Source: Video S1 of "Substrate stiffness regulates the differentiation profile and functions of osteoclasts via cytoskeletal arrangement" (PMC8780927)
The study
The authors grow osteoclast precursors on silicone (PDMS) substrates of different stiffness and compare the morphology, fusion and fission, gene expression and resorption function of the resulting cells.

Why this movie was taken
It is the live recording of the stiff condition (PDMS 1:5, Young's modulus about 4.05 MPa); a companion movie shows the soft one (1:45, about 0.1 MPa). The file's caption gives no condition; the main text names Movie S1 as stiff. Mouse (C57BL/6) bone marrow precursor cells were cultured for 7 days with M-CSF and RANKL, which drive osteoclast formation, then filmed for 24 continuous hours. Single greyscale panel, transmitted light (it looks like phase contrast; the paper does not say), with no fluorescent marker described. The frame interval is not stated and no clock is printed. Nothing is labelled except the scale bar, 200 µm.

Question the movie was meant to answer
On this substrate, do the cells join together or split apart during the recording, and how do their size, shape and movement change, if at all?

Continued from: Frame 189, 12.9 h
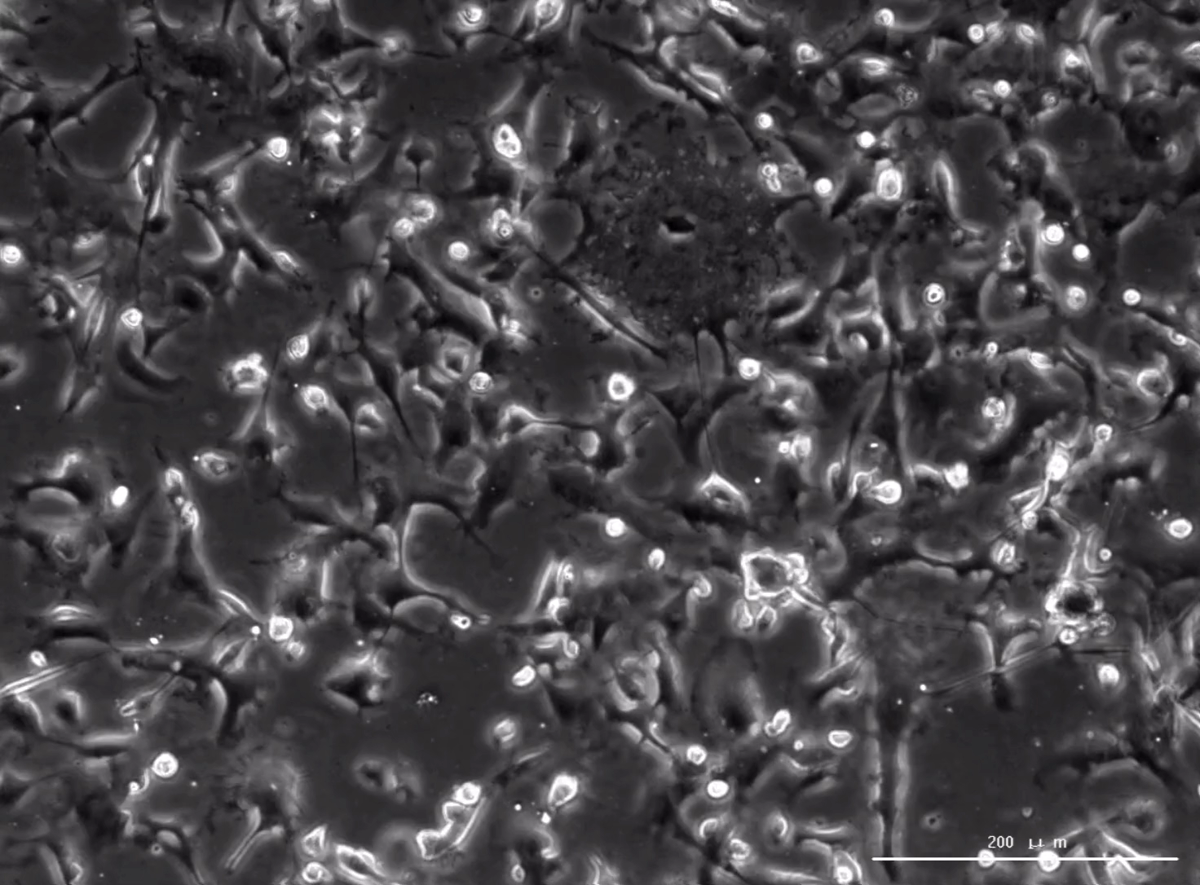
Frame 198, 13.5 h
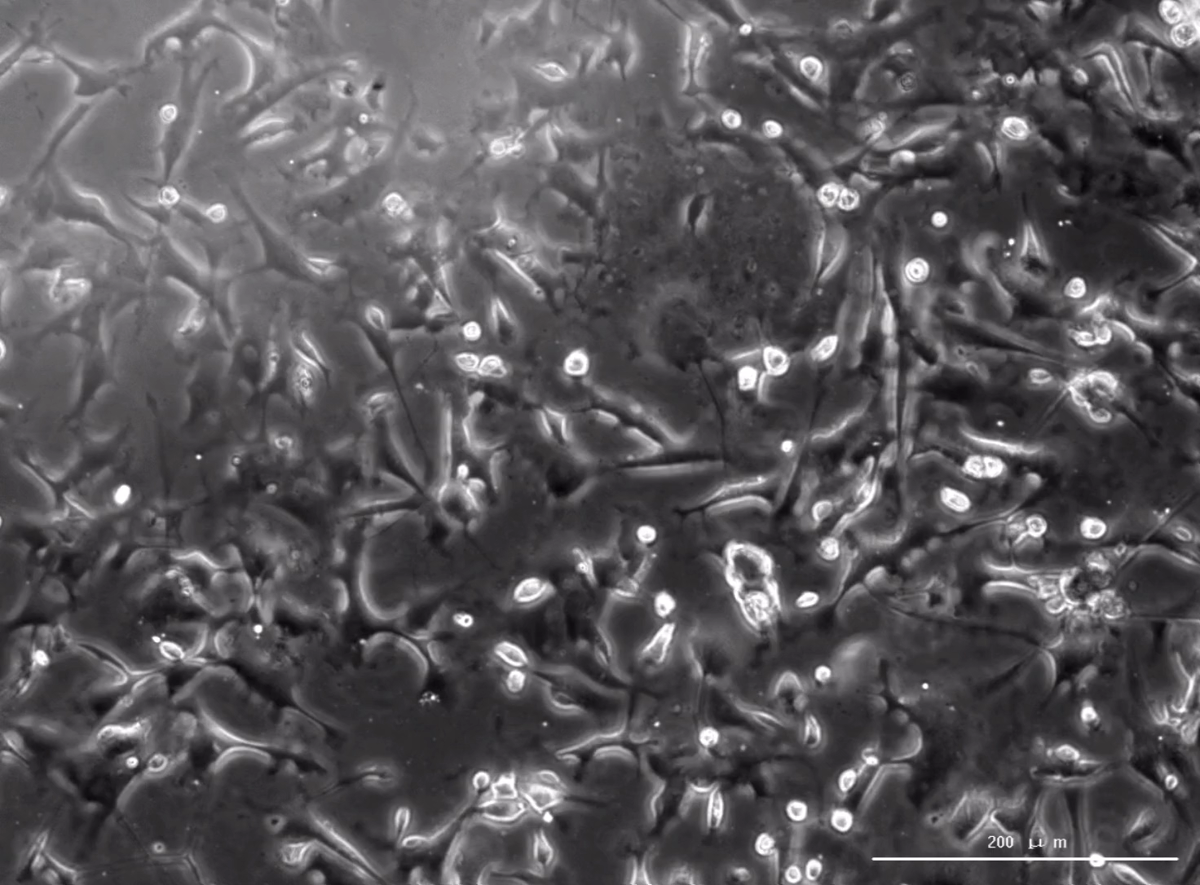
The giant osteoclast remodels its margin while staying one body, so the retraction I inferred at 12.9 h has not led to fission. In the first of two abrupt steps its lower edge becomes scalloped into small knobs, as if short stretches retract between surviving podosome adhesions. By 13.5 h this edge is smoother and reaches a darker patch below the main sheet, continuous with a downward strand that could be a protrusion or a touching precursor. The central gap narrows, then lengthens and turns, which suits a hole deformed by shifting tension. The cell's paler look is partly uneven illumination, so I would not call it thinning.

The vacuolated cell elongates into two linked loops about 60 µm long, while the thick-rimmed cell becomes a lumpy cluster; they remain apart. Between their neighbourhoods, a rounded cell is succeeded by a refractile doublet, possibly a dividing precursor, though two cells meeting would look similar. I see no confirmed fusion.

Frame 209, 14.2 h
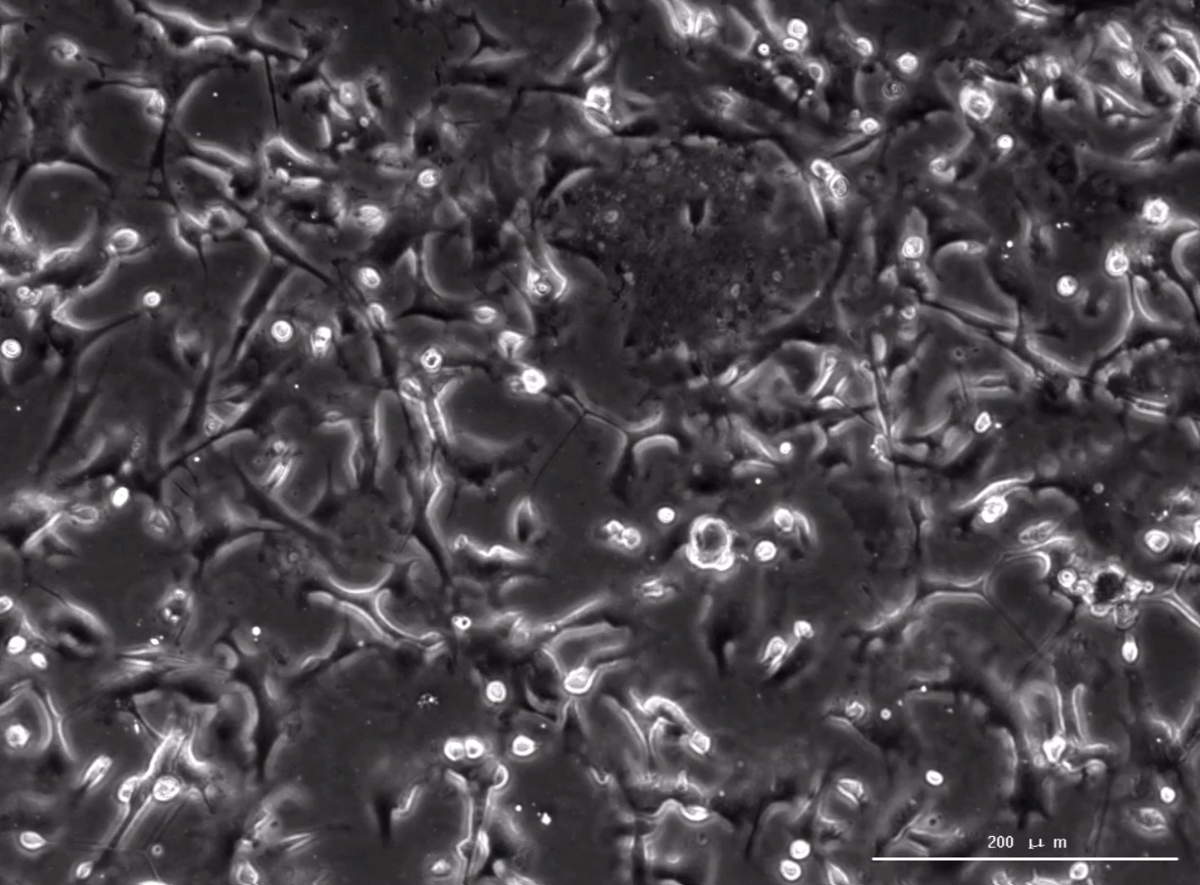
The giant osteoclast again redistributes its cytoplasm without splitting, in two abrupt steps separated by held moments. First its granular sheet reaches further down while small cells and a scalloped, pale area cut into its lower right side. By 14.2 h that lower extension has withdrawn and the cell is a broad dome, roughly 170 by 130 µm, with a concave lower-left edge. Podosome loss below with renewed spreading at the sides would explain this. The dark patch and strand seen at 13.5 h are gone, and I can find no separate granular daughter, so reabsorption is more likely than fission. The narrow central gap persists, supporting the cell's identity, and its earlier paleness lifts as illumination evens out.

The vacuolated cell goes from linked loops to a ring with small attached bodies, then to a cleaner ring about 35 µm across. This modestly restores the single-cell reading, although part of it may have detached. Nearby precursors keep re-forming thin, branched strands, probably under tension; none visibly fuses.

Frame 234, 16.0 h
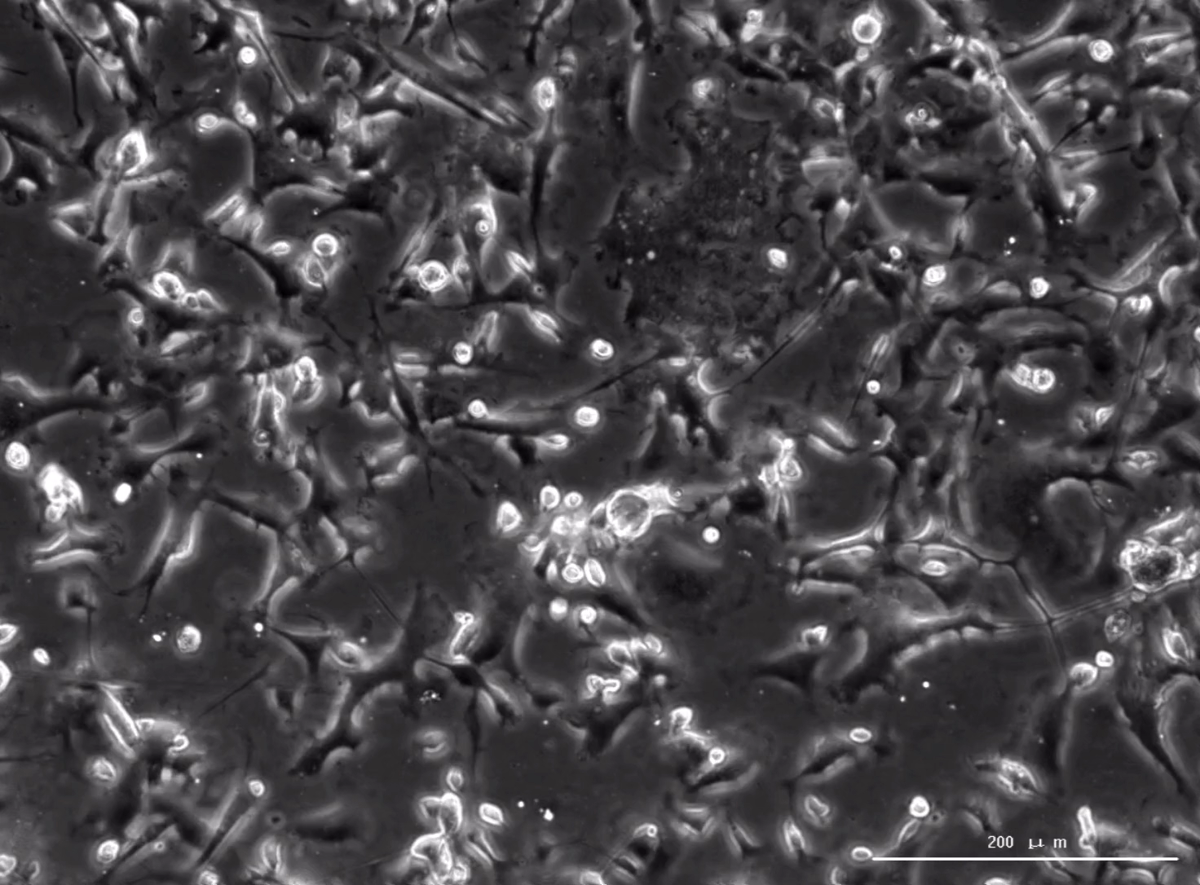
The giant osteoclast keeps migrating its cytoplasm without dividing. Its lower edge is first notched by 14.8 h. The granular sheet then stretches diagonally toward the lower right by 15.4 h, and by 16.0 h it has drawn back into an irregular body, roughly 120 by 150 µm, with a concave upper-left flank. Adhesions probably dissolve on one side while spreading continues on another. The central gap can no longer be found after 14.8 h, so it probably closed or was obscured, and continuity of position now carries the cell's identity.

The vacuolated cell first moves about 35 µm toward the giant, then drifts sideways. About ten small rounded cells collect beside it by 16.0 h, each keeping its own bright boundary, so this is aggregation rather than fusion. Some may be newly divided, as refractile doublets appear nearby at 14.8 and 15.1 h, although cells loosening their adhesion would look similar. Just below, a faint dark, granular patch persists from 15.4 h, possibly another thinly spread cell.

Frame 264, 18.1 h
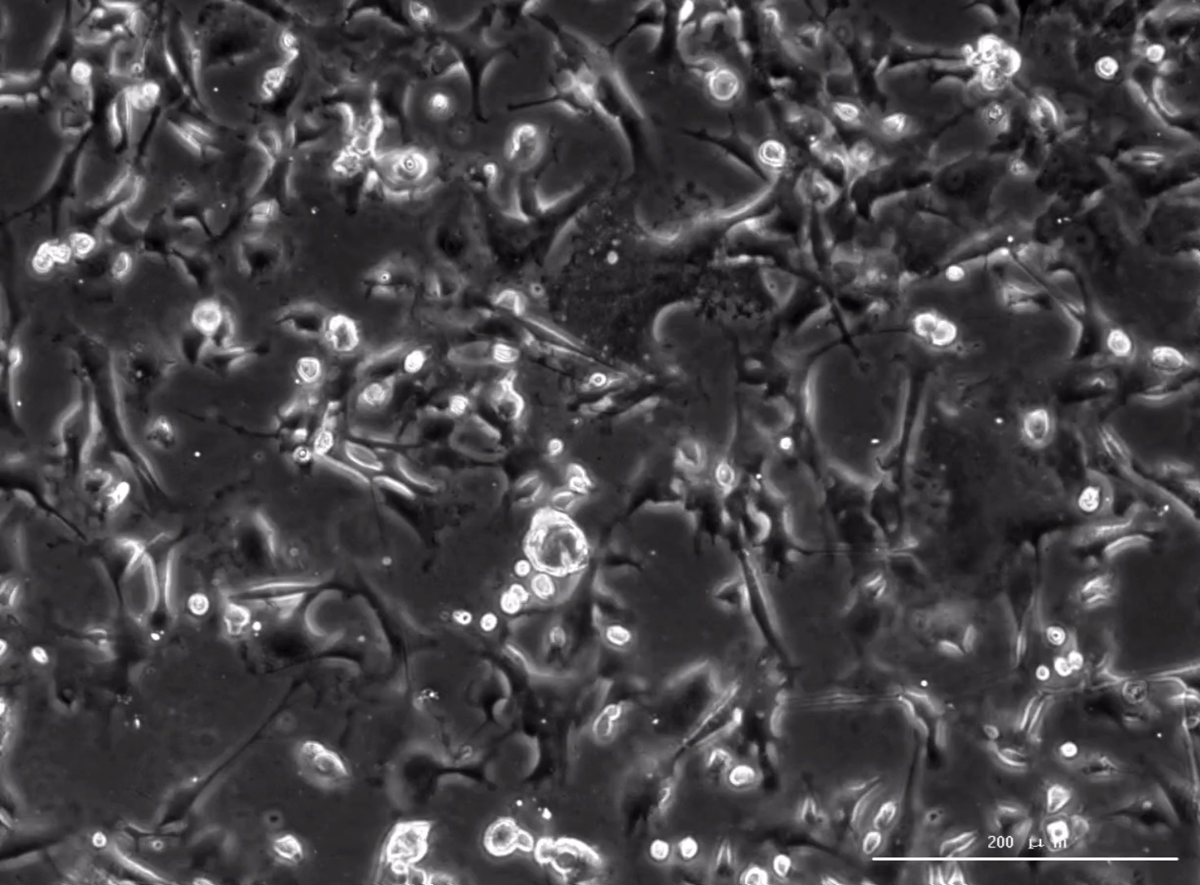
The giant osteoclast again contracts, re-spreads and then becomes pinched, without visible fission. It draws into a compact granular disc by 16.3 h, holds that form to about 17.0 h, then tapers below and stretches downward by 17.7 h. The last step is the largest: smooth bays above and below leave two granular lobes joined by a band about 45 µm wide. Podosomes have probably disassembled along these edges while contraction rounds them. Earlier waists were reversed, so this is only another fission candidate.

To its lower right, a dark, granular patch about 50 µm wide at 16.3 h spreads to roughly 80 by 110 µm by 18.1 h, and is probably another thinly spread osteoclast. It was already there while the giant was a single disc, so it did not come from the giant's new right lobe; I did not see it form by fusion.

The vacuolated cell moves about 50 µm into the place where the rounded cells had clustered and enlarges to roughly 45 µm. They regroup, leaving a short row beside it, so swelling, spreading or uptake of neighbours are all possible. The dark patch formerly below it shifts about 70 µm away by 17.4 h before I lose it, so it was probably a motile, thinly spread cell.

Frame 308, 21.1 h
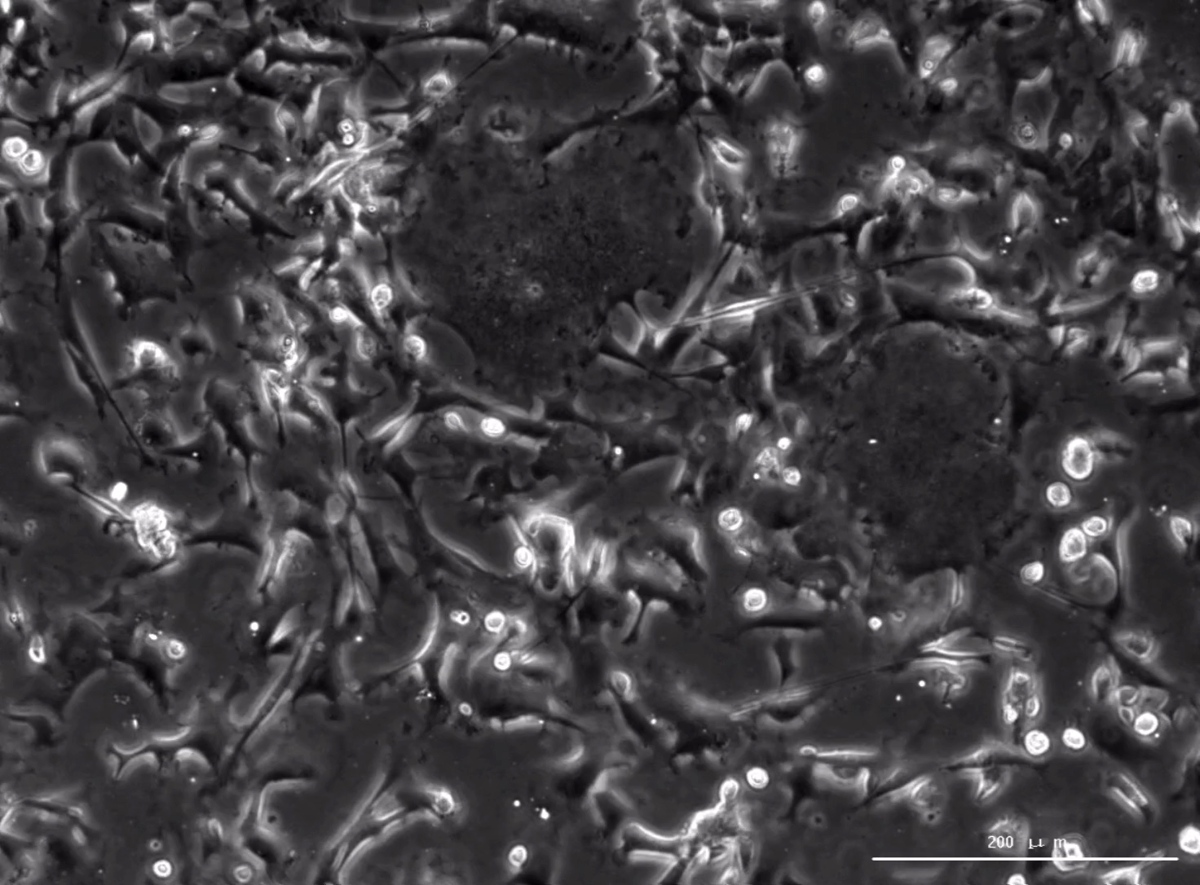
The two osteoclasts spread into broad, rounded sheets and stay separate, with small cells between them. The giant's paired lobes persist at 18.5 h; its right lobe then thins to an arm, and the cell shrinks to a granular body roughly 60 µm across by 19.1 h. From there it enlarges at every step, to about 90 µm at 19.6 h, 140 µm at 20.1 h and roughly 200 by 175 µm by 21.1 h. New podosome adhesions around the margin, outpacing contraction, would explain this outward growth. Fusion with precursors may add to it, but I see no cell merge and cannot count nuclei.

A faint, speckled patch about 35 µm across lies apart from the shrunken giant at 19.1 h, near the former right lobe, and I lose it after 19.6 h as the sheet re-spreads nearby. It could be residue, a thin part of the same cell or a small daughter, so fission is neither shown nor excluded.

The second osteoclast becomes distinct by 19.1 h and holds a granular sheet of about 120 by 160 µm, which strengthens its earlier identification. The vacuolated cell loses its ring by 19.1 h and becomes a bright, folded arch, perhaps by collapsing or flattening. Precursors crowd along the giant's left margin, either displaced or recruited as fusion partners.

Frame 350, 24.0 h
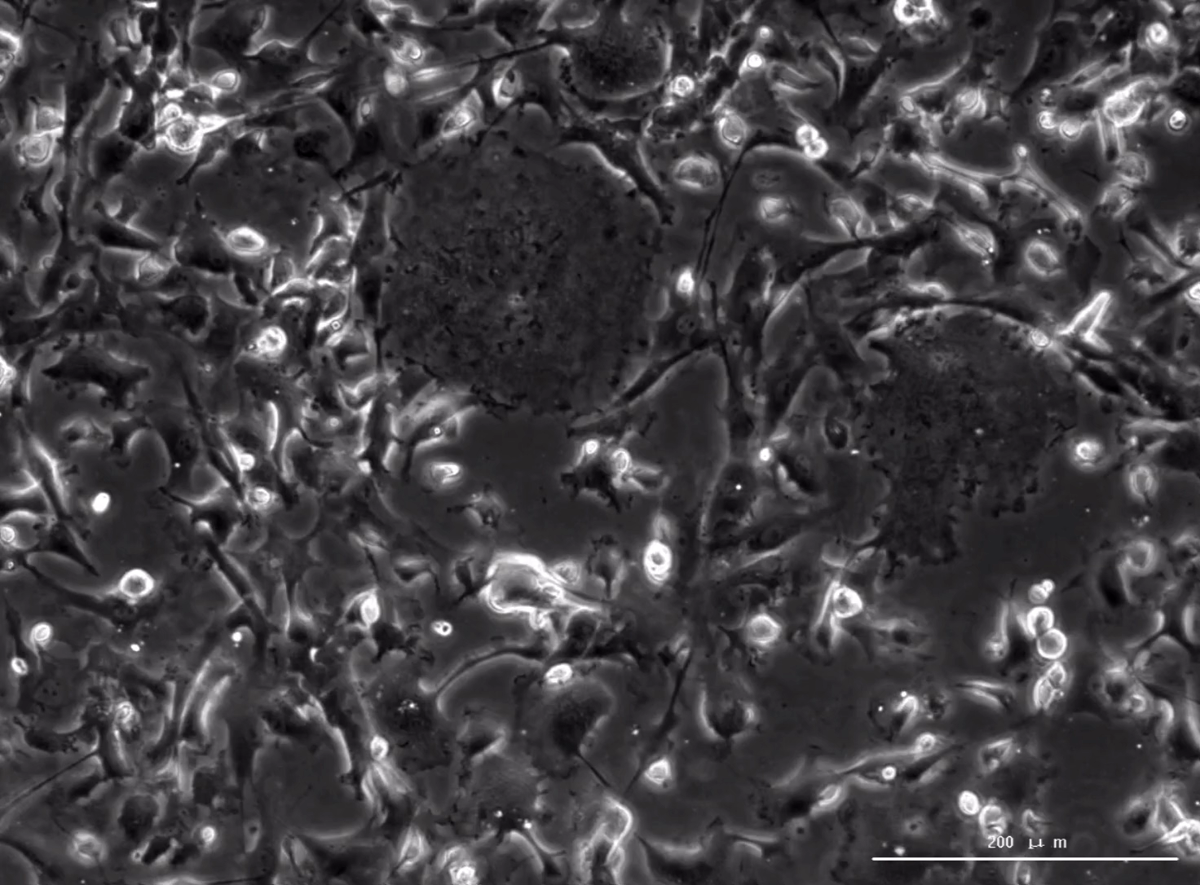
The two osteoclasts end the recording as separate, broad sheets that have diverged in margin behaviour. The giant withdraws its right flank by 22.1 h, narrowing to about 160 µm, then re-spreads into a nearly round disc roughly 185 µm across, as expected if podosome adhesions again ring the edge and balance contraction. Its neighbour instead becomes angular by 23.5 h and finishes with a smooth upper arc but a ragged, knobbed lower edge, probably retracting between surviving adhesions. Neither sheds a visible daughter. A third granular sheet extends into view above the giant from about 21.6 h and is about 70 µm wide at the end, probably another osteoclast partly out of view.

Precursors and rounded cells keep regrouping along the giant's left margin without visibly merging, so recruitment for fusion remains unproven. The vacuolated cell re-forms a ring by 21.6 h, then becomes pear-shaped and finally angular, so the collapse I suggested was reversible.

Overall, these cells repeatedly spread and retract, with no confirmed fusion or fission; attributing that to stiffness requires the soft comparison.

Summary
RANKL-driven marrow precursors become osteoclasts by fusing. Osteoclasts spread on podosomes and retract when those adhesions are lost and actomyosin pulls. That mechanism comes from other work; podosomes are not resolved here and nuclei cannot be counted.

At 0 h one probable giant osteoclast, at least 200 µm across, lies thinly spread among motile precursors and some smaller granular cells. It draws into a dense body by 3.4 h, opens a bay roughly 80 µm deep at 4.8 h, looks ragged at 6.9 h and regains a coherent body by 8.0 h. A narrow neck leads to a granular lobe at 11.1 h; the lobe is gone by 11.3 h, and a near-round disc forms by 12.6 h. The giant becomes two-lobed at 18.1 h, shrinks to about 60 µm by 19.1 h and is broad again by 21.1 h. A second granular sheet spreads from a small patch, traceable from about 16.3 h, and both remain separate at 24.0 h. Throughout, precursors extend, retract and exchange neighbours. The movie holds about 70 distinct moments, roughly 20 minutes apart, so net changes can be measured but identities and faster events between moments are inferred.

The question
Partly answered. Size, shape and movement clearly change: the giant repeatedly spreads, retracts and shifts position (0, 4.8, 13.5 and 24.0 h), while small cells rearrange between steps. It ends as a disc roughly 185 µm across, with no steady growth or shrinkage.

Joining and splitting are not settled. I confirmed neither. Waists and lobes at 3.4 and 4.8 h left no identifiable daughter. The lobe beyond the 11.1 h neck, and a small patch left beside the giant at 19.1 h, were lost to view, so they could be reabsorbed cytoplasm or small daughters. Crowded precursors never visibly merged, but overlap can mimic fusion. In the companion soft movie I see no sheet as large as this giant and many rounder cells, but one field per condition cannot establish an effect of stiffness.

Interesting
1. The giant's waists and bays mostly reverse. In cultured osteoclasts, compartments joined by thin bridges may part, or move back together, and separated cells can fuse again (PMC3349023). Pinching here may therefore be ordinary retraction, with fission needing a further step. I am fairly confident of the shape changes, less so of the fate of the small lobes. Faster imaging with labelled membrane, actin and nuclei, with and without myosin inhibition, would test this.

2. The second large osteoclast was a patch about 50 µm wide at 16.3 h, while the giant was a single compact disc, and spread to about 120 by 160 µm by 19.1 h. This argues against an origin from the giant's 18.1 h lobe and suits spreading of a cell already present, although fusion of precursors could contribute. I am confident it is there, less so of how it grew. Mixing precursors carrying two nuclear colours and tracking them would distinguish fusion from spreading.

3. The vacuolated cell appears to travel roughly 360 µm overall, allowing for stage drift, while repeatedly losing and regaining its ring. The giant does not share this path. It could be a motile cell with large vacuoles, or a changing cluster; it can be followed step by step, but whether it is one cell is uncertain. Membrane and fluid-uptake dyes, a viability marker and confocal tracking would tell.

